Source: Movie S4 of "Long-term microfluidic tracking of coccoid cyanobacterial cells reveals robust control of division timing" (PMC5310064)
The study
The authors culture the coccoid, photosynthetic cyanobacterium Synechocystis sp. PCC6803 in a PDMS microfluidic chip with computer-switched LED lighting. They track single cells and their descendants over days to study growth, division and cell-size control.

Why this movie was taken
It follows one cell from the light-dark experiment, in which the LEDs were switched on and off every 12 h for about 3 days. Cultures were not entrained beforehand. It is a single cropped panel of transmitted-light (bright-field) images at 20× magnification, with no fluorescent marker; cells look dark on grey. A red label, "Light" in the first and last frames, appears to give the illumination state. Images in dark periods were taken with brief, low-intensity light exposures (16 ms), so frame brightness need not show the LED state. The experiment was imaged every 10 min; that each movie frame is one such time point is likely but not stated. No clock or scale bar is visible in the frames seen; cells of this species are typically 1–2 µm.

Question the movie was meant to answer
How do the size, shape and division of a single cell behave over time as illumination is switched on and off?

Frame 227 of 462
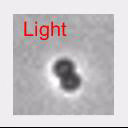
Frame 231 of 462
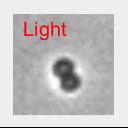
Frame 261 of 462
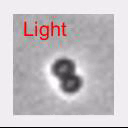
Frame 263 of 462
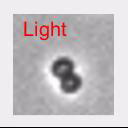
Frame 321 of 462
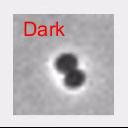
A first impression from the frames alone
Final separation differs greatly between two successive divisions of one lineage: fast in uninterrupted light, not complete after more than a full day for the division a night interrupted. Seen: the constricted mother gives two distinct daughters by frame 4, about a cell diameter apart by frame 9. Her descendant is caught with a shallow waist at the first dusk, becomes a figure-eight by about 227, stays joined through the rest of that light period and the second night, and still touches its sister at one edge at 462. The joined lobes gain about 17% in projected area between 231 and 261, so being joined does not block growth. Inference: a night-long pause may leave septal wall or outer envelope that is hard to split, or the first pair may simply have had a force (flow, pili) pulling it apart. If the septum closed early, septation and daughter release are separately controlled. Only two divisions are compared, and the start of the mother's constriction was not seen.

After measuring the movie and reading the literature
Cell division pauses at night, finishes next day
One bacterium caught dividing at dusk stayed joined for about a day and a half because growth and narrowing stop in the dark; whether the night also made its halves harder to part cannot be told, since the 'fast' division it was compared with was filmed only at its last moment.

Does a night falling in mid-division leave sister cells unusually hard to part? The deciding test cannot be run here: the continuous-light movies hold just one division complete from waist to gap, and the light-dark movie holds one. What can be said is that the reader's contrast fails.

The long joining is real. The cell has straight sides at frame 66 and a shallow waist by 74-80. Lights go off at 82, on at 187, off at 296 and on at 404. Area and waist hold still in both nights, and the pair is a figure-eight throughout the second. It comes apart over most of its junction at about 420-430, two to three hours after the second dawn if periods are 12 h, and still touches at one edge at 462.

The first division cannot be called fast. That mother was constricted at frame 1 and parts three frames later. Movie S1's three pairs also part within one or two frames, yet two of them had been figure-eights since frame 1.

Of about 350 frames from waist to release, 213 are dark. The 137 light frames count against my reading: the one complete continuous-light division took about 60, though another was unfinished after about 95, and frame intervals there are unstated. Growth to release was also larger, about 1.8-fold against 1.5-1.6. On the other side, in the light panel of Movie S3 four of ten followed pairs parted within 119 frames, some by 21 and some after 100, and six did not; about five stayed joined for 90 frames or more. Whether those cells had met a night before is unknown. Growth while joined also occurs in continuous light: Movie S2's sisters elongate before a gap opens, and Fig. 2c shows a touching pair dividing again.

So the seen part is a pause in the dark and variable parting; why parting varies is untested. A small extra cost of the night is possible, but one cell cannot show it. Septum closure, wall changes and separate control of release have no marker here.

The source paper already has the pause. It says constricted cells halt in darkness and finish in the next light; Fig. 3c appears, by eye, to show this same cell, and Fig. S7b shows another cell's flat night and immediate regrowth. Generation times match continuous light once dark time is removed (Fig. 4b), and this cell's roughly 23 light-hours fits that range. The paper does not time release. Searches found no other paper that does so for Synechocystis.

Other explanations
1. Night leaves wall or envelope that is hard to split, about 15%. For: light-time and growth at release exceed the 1 complete continuous-light case. Against: long joining in 5 of 10 light-panel pairs; most narrowing followed night 1, and parting came 2-3 h after dawn 2. No marker; not excluded.
2. Outside force (flow, pili) parted the first pair: possible, no force measured. For: 3 of 3 S1 pairs part within 1-2 frames; paper gives 10-20 min.
3. Early septum closure with late release: untestable in bright field.
4. Slower growth late in light period 2 (plateau at about 263-295) delayed release: possible; plateau may be partly focus.
5. Censoring of the first division: shown; enough to remove the claimed contrast whichever rival is right.

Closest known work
PMC5310064 (source, passages and figures opened) is nearest: dark pause and completion next day, apparently in this very cell. Left as new: only the timing of release in one cell (137 light frames), with no valid comparison.
PMC6275512 (passages opened): Synechococcus elongatus in light-dark cycles; growth tracks light and some cells divide only the next day. Differs: entrained rod, no release of sisters in the passages read.
PMC4999543 (passages opened): daughter separation as its own step, fast in Staphylococcus and Actinobacteria, gradual in two Gram-negative cocci. Differs: no cyanobacterium in the passages returned.
Searches returned nothing on light-dependent release in Synechocystis.

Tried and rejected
Duplicate frames: none. Lobe brightness as a sign of septum closure: rejected, jumps with focus. First division's onset: not measurable. Automatic tracking of S3 pairs jumped to neighbours; replaced by fixed crops (drift 1 px or less), 21 positions, with 10 pairs scored by eye every 10 frames (rows 0-5, 7, 9, 11, 16); the others moved off, had neighbours in the crop or were not scored. Of the 10, rows 7, 9 and 11 became clearly waisted only during the clip, so their joined times are short and censored. Dark-panel pairs move too much to follow. Hours for S1-S3: not given, their intervals are unstated.

